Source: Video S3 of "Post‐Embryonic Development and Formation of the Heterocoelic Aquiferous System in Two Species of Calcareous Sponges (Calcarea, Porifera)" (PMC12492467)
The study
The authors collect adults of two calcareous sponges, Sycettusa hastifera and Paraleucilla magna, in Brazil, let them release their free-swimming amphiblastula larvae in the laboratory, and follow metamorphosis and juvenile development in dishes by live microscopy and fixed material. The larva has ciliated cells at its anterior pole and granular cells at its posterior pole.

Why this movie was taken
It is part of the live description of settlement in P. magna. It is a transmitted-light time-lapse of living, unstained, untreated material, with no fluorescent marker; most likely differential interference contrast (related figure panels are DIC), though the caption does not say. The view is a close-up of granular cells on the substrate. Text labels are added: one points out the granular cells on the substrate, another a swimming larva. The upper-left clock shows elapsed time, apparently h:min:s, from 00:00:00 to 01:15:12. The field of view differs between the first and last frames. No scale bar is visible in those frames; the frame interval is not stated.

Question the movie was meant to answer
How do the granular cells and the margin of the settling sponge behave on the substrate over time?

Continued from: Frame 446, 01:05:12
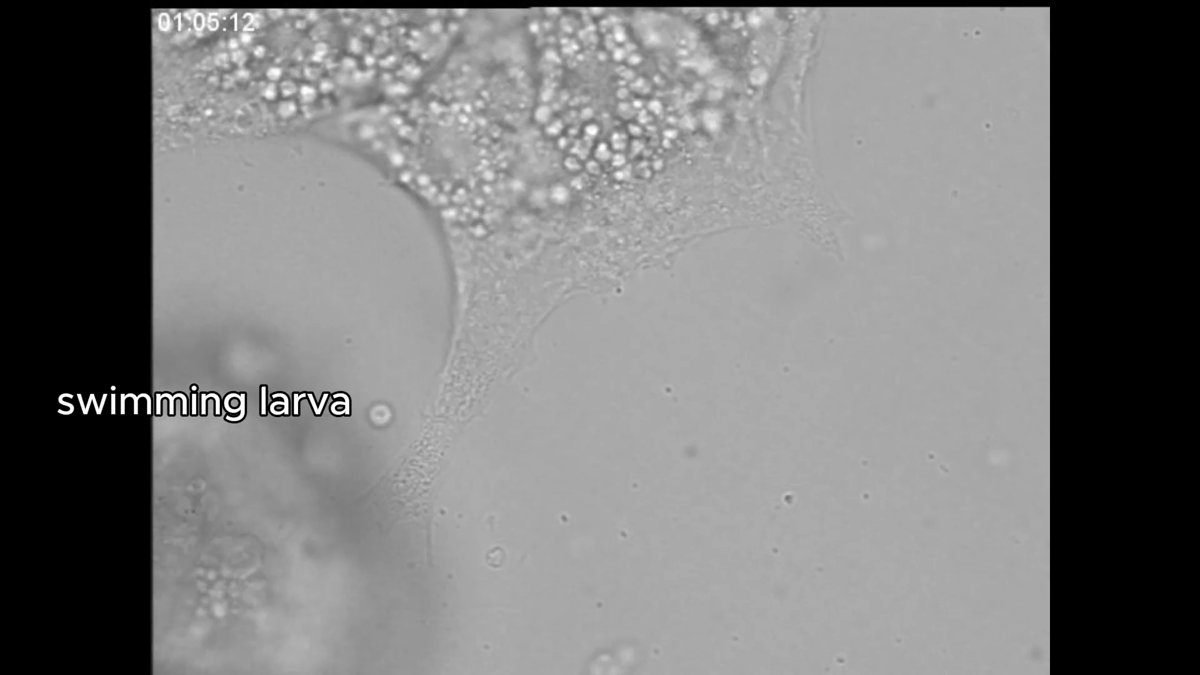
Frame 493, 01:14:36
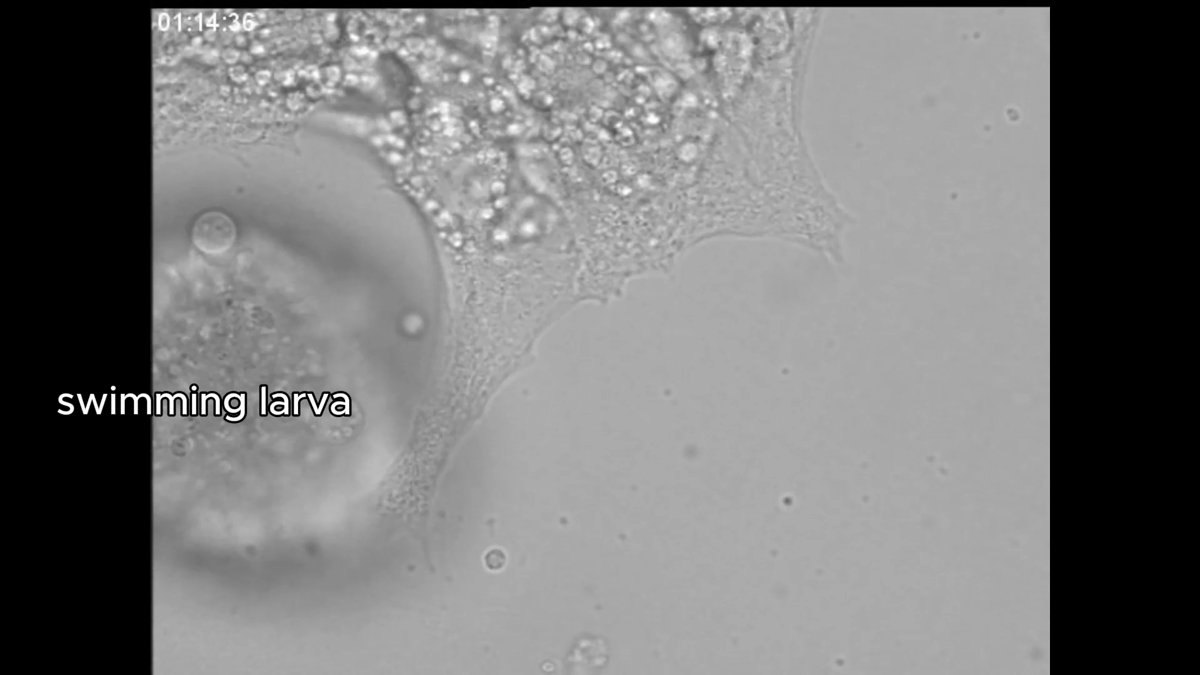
The granular cells keep widening the long extension instead of lengthening it. Its foot and remaining fine tip stay nearly fixed relative to substrate particles, while the outer side of the shaft fills from an irregular edge into a smooth arc. The opposite arc advances only slightly into its bay. This again fits lamella spreading along an anchored process, with tension smoothing the edge. The front between extension and side process briefly puts out another straight filopodium, present from 01:10:24 and almost withdrawn by 01:11:48, so most of the margin still probes without gaining a lasting hold.

The large inclusions beside the smooth arc creep farther into the extension's base, more slowly than before. In the neighbouring cell, the dense cluster reopens into a ring around a clear, probably nuclear centre, so the packing was temporary. A dark cleft appears beside the inner end of the smooth arc from about 01:11, perhaps a deepening fold or a loosening boundary.

The larva moves closer and overlaps the foot without visibly displacing it. Rounded, granule-bearing bodies project from the larva: one looks stalked at 01:09:48, while another swells and clears before fading. They could be blebs or cells being shed; focus contributes, and adhesion to the extension remains unproven.

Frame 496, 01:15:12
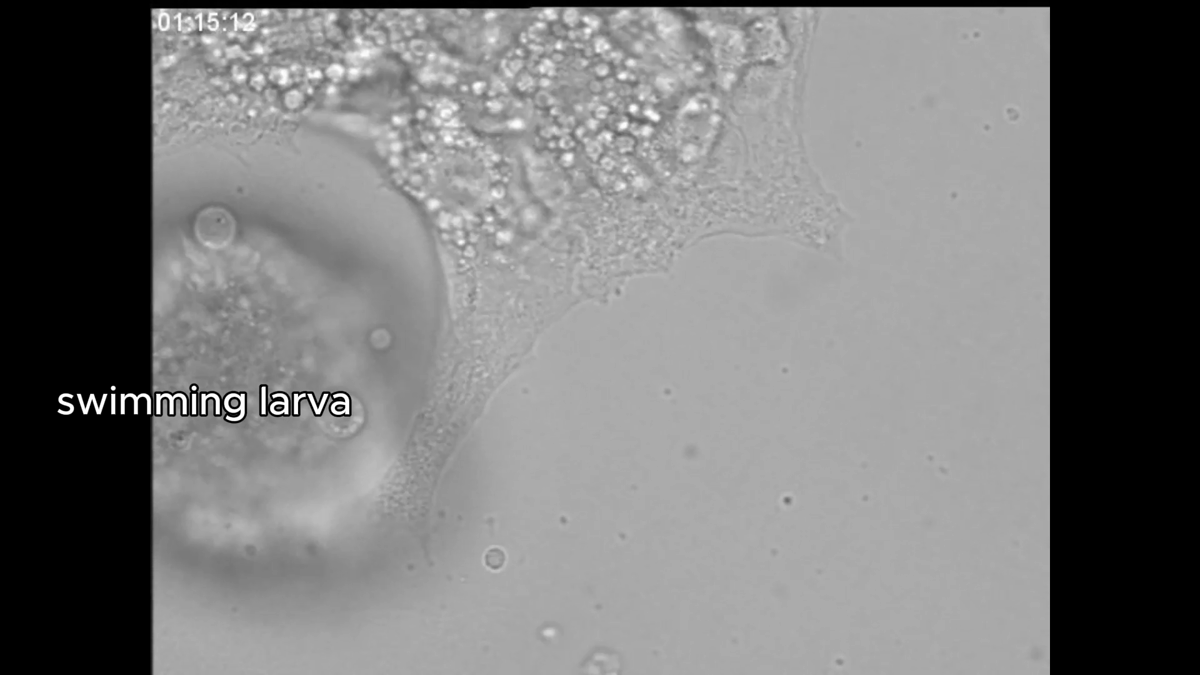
The granular cells hold their margin over these last 36 seconds: the long extension's foot and fine tip, the side process and the arcs between them stay in place relative to substrate particles. This stability again fits an anchored edge under tension. A few small inclusions lie slightly farther into the extension's base, but the shift is too small and brief to separate from the cell body's slow creep. The dark cleft blurs and the clear centres change contrast, probably mostly through focus.

The larva stays over the foot without visibly bending it. A small round body between them moves back and forth, then inward, so it is probably a freed cell or vesicle carried by water currents, perhaps stirred by larval cilia. A granule-bearing sphere on the larva sharpens within 12 seconds, more likely by entering focus than by forming.

Over the whole movie, therefore, spreading is slow and local: smooth arcs creep forward, some processes anchor and are filled by lamella while others withdraw, and cell bodies follow later.

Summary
Granular cells, posterior in the *P. magna* larva, form the newly settled sponge's flat rim. In other calcaronean sponges such cells become pinacoderm, the outer epithelium; in this study's later *P. magna* time-lapse, rim cells are labelled pinacocytes. Thin, nearly granule-free lamella and fine processes lead, and cell bodies carrying refractile inclusions, probably yolk or lipid, follow later. Actin protrusion, adhesion and cortical tension probably drive this.

At the first site, lamella crept into a concave bay at a nearly steady pace from 00:00:00 to 00:29:48. The nearest cell body stayed put until about 00:16, then closed about half the gap to the edge by 00:27:24. A filopodium grew beside the lobe from 00:22:48 and its base filled with lamella.

At the corner followed from 00:30:36, a long process appeared within 12 seconds (by 00:38:36), splayed at its end by about 00:44:48, filled with cytoplasm (mostly after 00:51) and widened into a footed extension by 01:14:36. Another process withdrew (00:42–00:46). The side process kept its tip in almost the same place while the concave edge above it advanced steadily until about 00:55; the front between the two gained little. A swimming larva later overlapped the foot without visibly displacing it.

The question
The movie answers this partly. It clearly shows slow, local spreading: 00:00:00 to 00:29:48 shows the bay filling and a cell body following, and 00:30:36 to 01:15:12 shows lamella filling in around long-lived processes, once drift is corrected using substrate particles. Smooth arcs lie between protrusive points at both sites. A stretch of rim seen at 00:30:00 and again at 00:55:36 had gained little, so neighbouring regions differ.

It does not show forces, adhesions or what the cells become. There is no scale bar, and the title gives 6 s per frame where the clock steps 12 s, so absolute speeds are uncertain. Field moves prevent a continuous record, and refocusing (such as at 00:07:24, 00:16:36 and 00:29:12) limits interior readings. Only one sponge's spreading is followed.

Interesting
1. Lamella advances along anchored processes. The side process's tip stays almost fixed for about 45 minutes, while a process that withdraws leaves no lasting gain, so filopodia may choose where the sponge spreads. In fibroblasts, filopodium adhesions likewise elongate as lamella overruns them (PMC4167701). The pattern is fairly secure; the mechanism is not. Cutting single processes by laser, inhibiting Arp2/3 or formins, and staining F-actin and adhesion proteins would test it.

2. The long process appears between two frames, after a refractile ridge builds in the tip, with no focus change at that step. It may be a raised process laid onto the substrate rather than one newly grown. Confidence in the sudden appearance is high; in laying down, low. Faster imaging with z-stacks and labelled membrane would separate these.

3. Granule-free outlines and shifting fine lines lie among the granular cells (00:13:48–00:29:48), some labelled "Collencytes?". They could mean that motile mesohyl cells are present early in settlement. Confidence is low: folds, nuclei or internalised cilia could look similar. Electron microscopy of the same region, collagen labelling and tracing of photoconverted cells could identify them.

